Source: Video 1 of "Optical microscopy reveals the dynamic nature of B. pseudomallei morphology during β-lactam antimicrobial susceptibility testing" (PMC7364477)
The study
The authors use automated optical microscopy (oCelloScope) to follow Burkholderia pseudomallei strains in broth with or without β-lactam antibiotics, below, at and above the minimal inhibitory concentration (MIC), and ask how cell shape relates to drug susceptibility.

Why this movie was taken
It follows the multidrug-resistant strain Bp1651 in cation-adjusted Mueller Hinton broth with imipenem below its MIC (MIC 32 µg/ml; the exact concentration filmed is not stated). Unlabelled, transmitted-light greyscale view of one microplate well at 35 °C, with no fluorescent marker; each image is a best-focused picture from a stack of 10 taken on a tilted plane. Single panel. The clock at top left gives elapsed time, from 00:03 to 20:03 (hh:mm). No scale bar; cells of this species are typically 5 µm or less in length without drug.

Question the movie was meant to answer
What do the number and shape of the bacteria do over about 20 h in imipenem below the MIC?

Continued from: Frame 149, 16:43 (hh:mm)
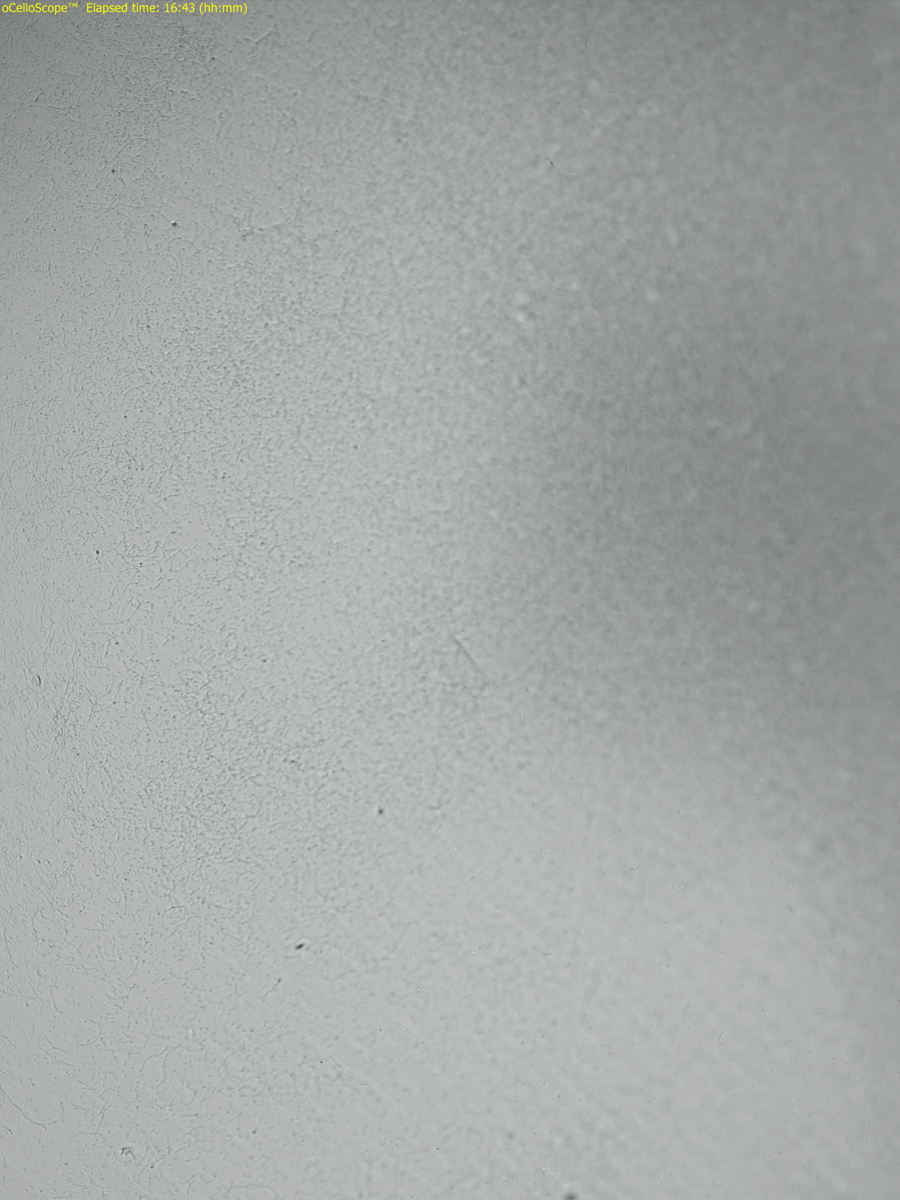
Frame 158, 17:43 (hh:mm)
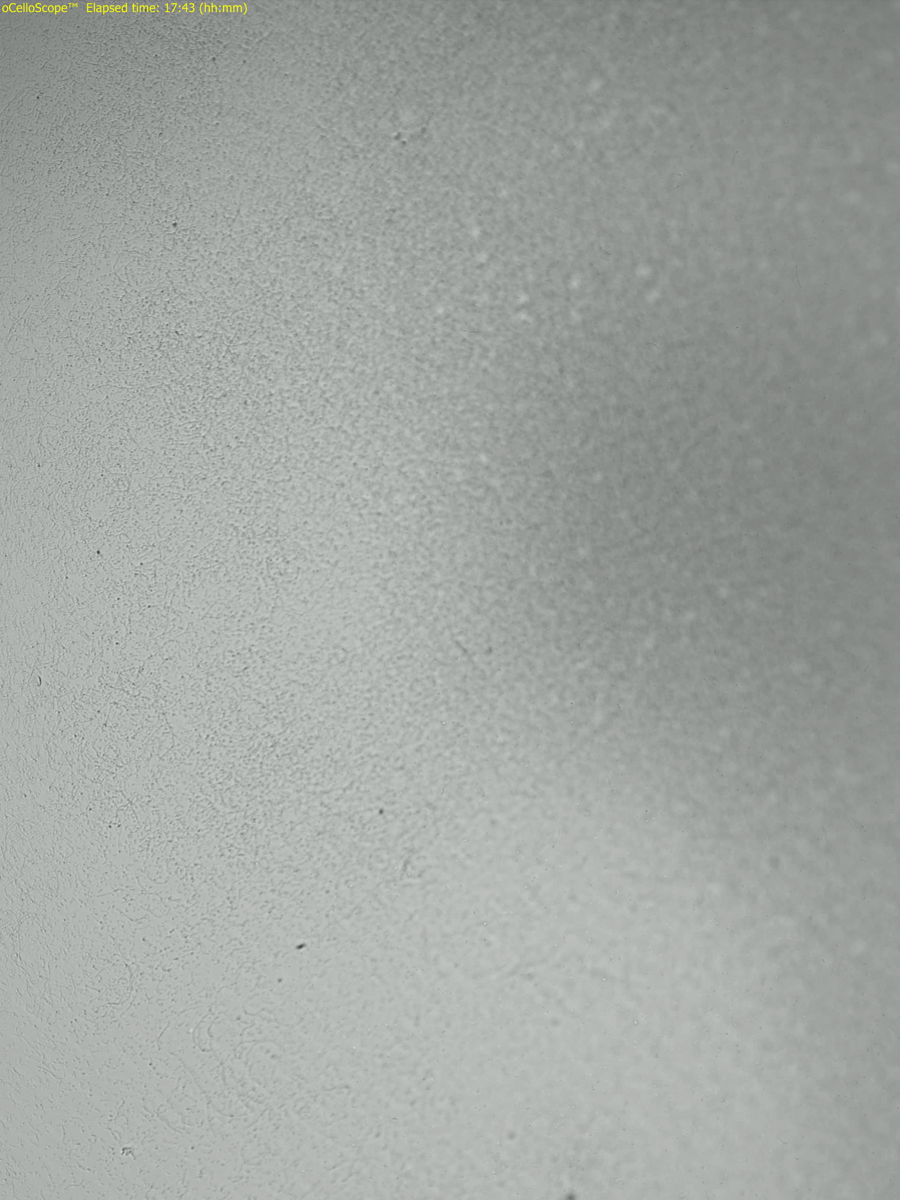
The population is still multiplying, and short cells are now the most numerous form that can be resolved. By 17:43 the in-focus region is an almost continuous, fine-grained layer of short rods and specks, and gaps between the 16:43 tangles have largely filled. The grain also advances gradually into the smoother part of the defocused side, so growth has not visibly reached a plateau.

Fine grain alongside rising density is what septation would produce as it keeps pace with elongation: added wall is partitioned into daughters instead of extending one cell. Relief of septal PBPs as imipenem is hydrolysed remains a likely cause, though drug level is not measured and a less affected subpopulation could be overgrowing the filaments.

Filamentation has not ended. Where cells are sparser, long curved threads lie side by side in a conspicuous swirl, at least as long as the filaments of the early hours, though some may be cells lying end to end. They show best where the layer is thin, so others may be hidden beneath the dense grain. More bright, blurred spots appear in the defocused region; these may be small clusters or rounded cells at another depth, but their identity is unclear and they are not evidence of lysis.

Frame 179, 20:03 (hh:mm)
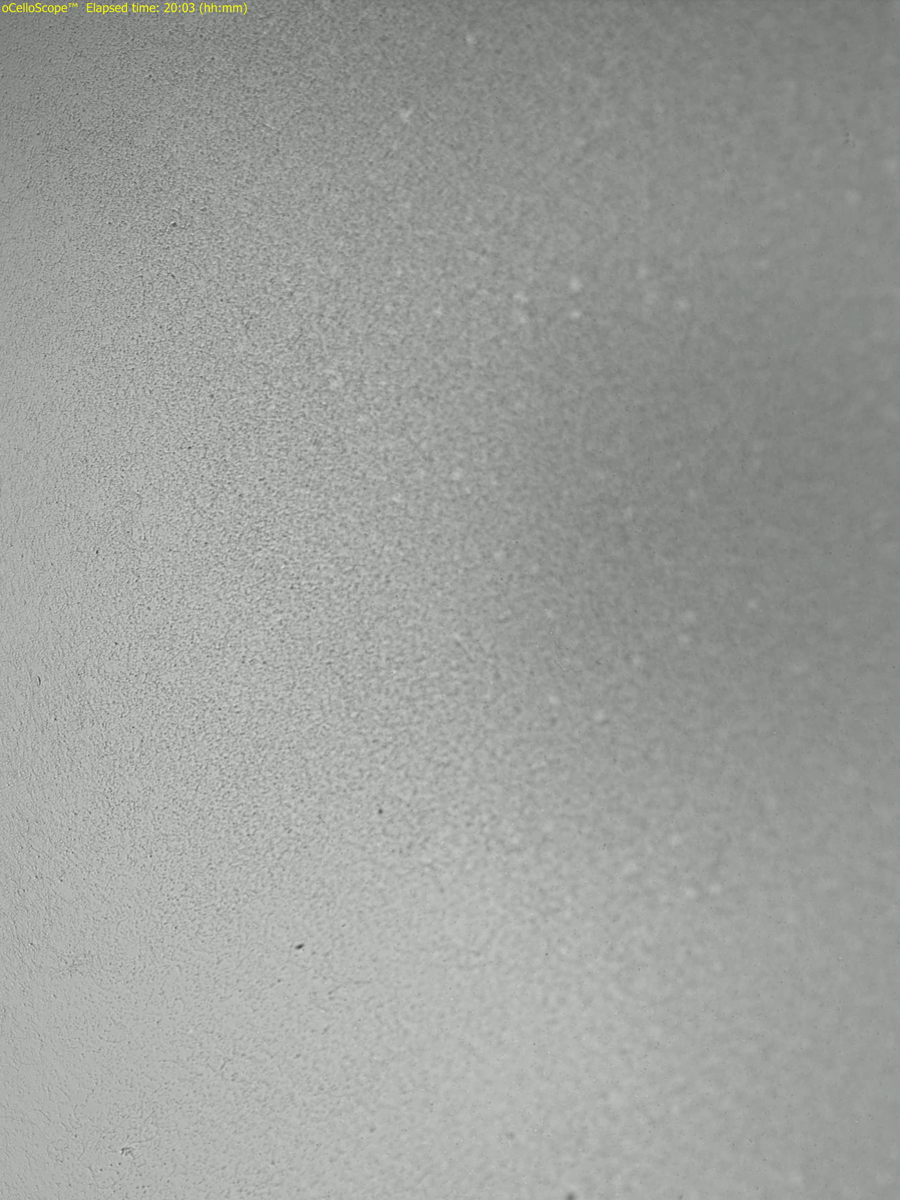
The population ends the 20 h still becoming denser, with short cells the commonest visible form. Between 17:43 and 20:03 the fine grain keeps strengthening in the sparser areas and the field dims steadily as cells block more light, with no clearing or wave of lysis. In the smoother defocused region the grain strengthens until about 19:00 and then changes little, probably because overlapping cells at many depths blur together; the steady dimming argues against a stop in growth.

The long curved threads of 17:43 do not vanish at once: some are still plain at about 19:20 in the sparser areas, and only by 20:03 are they hard to pick out. Septation may have largely caught up with elongation by the end, but crowding hides filaments increasingly well, so their late scarcity is weak evidence of recovery.

Taken together, the cells first rounded or lengthened, then multiplied with many short cells among persistent filaments. Falling imipenem through PenA is a likely cause. Overgrowth by less affected cells could look the same, and reductive division as nutrients run down might also shorten cells this late.

Several bright, blurred spots hold their positions, so they are probably settled or attached clusters rather than freely drifting swollen cells, but their identity stays unresolved.

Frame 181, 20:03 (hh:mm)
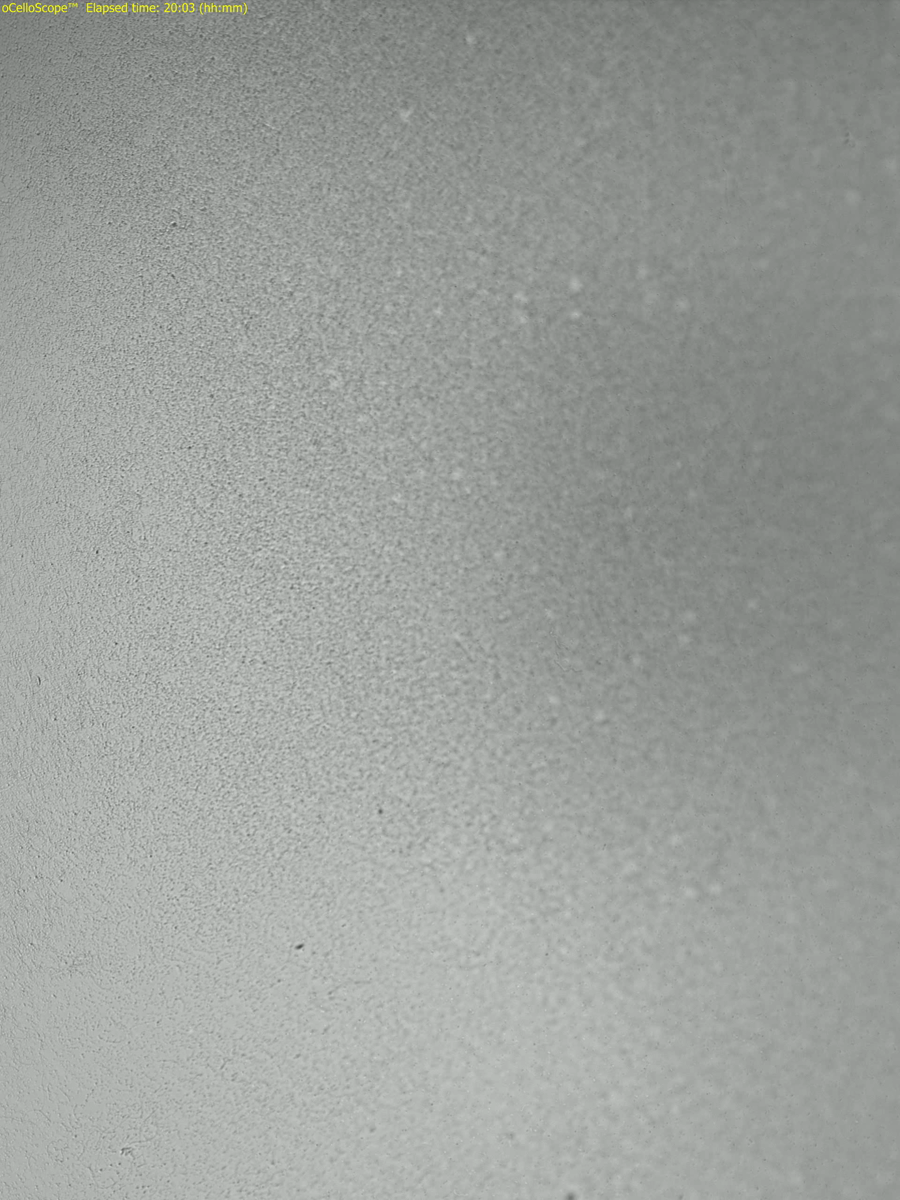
The bacteria show no change here because no biological time passes: the clock stays at 20:03, and the dense grain, sparse margins and bright blurred spots all match the previous view. This is the final image held, so it is not evidence that growth has stopped or reached stationary phase. The unchanged spots likewise add nothing to the case that they are settled clusters.

The end state is therefore a crowded population that grew through imipenem below the MIC after an early phase of rounded bodies and a long filamentous phase. Individual outlines are barely resolved in this layer, so the fine grain suggests mostly short rods but could hide filaments. Whether septation recovered because PenA and spontaneous decay lowered the drug, or because less affected cells took over, remains open, since neither drug level nor lineage is visible.

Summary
*B. pseudomallei* Bp1651 survives by balancing peptidoglycan synthesis against imipenem, which acylates the PBPs that build sidewall and septum. At 00:03 the inoculum is sparse specks. From about 02:43 most cells become larger, darker round bodies, which peak near 04:43, halve by 08:03 and are scarce by 10:43; rods appear from about 03:30 and lengthen into curved filaments by 08:03. So wall synthesis was probably disturbed in two ways: sidewall growth failed in the rounded cells, while septation lagged in the filaments, and some threads bear a dark round body at one end. Single filaments grew little longer after about 08:00–10:40. Separate bodies, flat or falling from 04:43 to 07:20, then rose, doubling about every 2 h between 10:43 and 13:23, mainly as short rods and specks. Filaments persisted beside them to at least 19:20. By 17:43–20:03 a fine-grained layer filled the in-focus region and spread into the defocused side. No wave of lysis was seen directly. Division probably recovered as PenA lowered imipenem, but overgrowth by less affected cells fits equally well. Neither drug level nor lineage is visible, and unseparated chains could pass for some filaments.

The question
In imipenem below the MIC, the bacteria multiplied from sparse specks to a dense population. They first appeared mostly as enlarging round bodies (02:43–05:23), then as filaments with fewer round bodies (08:03), then as short cells multiplying among filaments and tangles (10:43–15:43), and finally as a crowded layer of mostly short cells (17:43–20:03). The movie answers clearly that the population grew and filamented: compare 00:03, 05:23, 08:03, 13:23 and 20:03. It answers the late shape only partly, because crowding and defocus can hide long cells, and early counts are confused by settling. It cannot show that imipenem caused these shapes, since it includes no drug-free control, although drug-free *Burkholderia* did not elongate in earlier work with this instrument [PMC6299660]. Nor can it give absolute cell lengths or the mechanism.

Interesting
1. Round bodies and filaments occur together. In *P. aeruginosa*, imipenem below its MIC binds most PBPs but PBP3 least [PMC9927461], so rounding is expected and filaments are not. Bp1651 may have different PBP affinities, or an SOS-type block. Filamentation is clear, its cause is not. Test by Bocillin competition for PBPs, fluorescent D-amino acid and FtsZ labelling, and an SOS reporter.

2. Round bodies halve between 05:23 and 08:03, and the total count dips near 07:20. They may be PBP2-inhibited cells that lyse or revert to rods; bodies at thread ends could be bulges or rods growing out. Confidence in the decline is good, in any fate low. Test by tracking immobilised cells with membrane and viability dyes.

3. Short cells increase from about 08:00 while filaments persist. This could be drug loss, with filaments dividing, or growth of a less susceptible subpopulation; the long coexistence leaves the second fully open. Confidence in the coexistence is good. Test by measuring imipenem over time, re-dosing at 14 h, comparing a *penA* deletion mutant, and retesting the MIC of the 20 h cells.

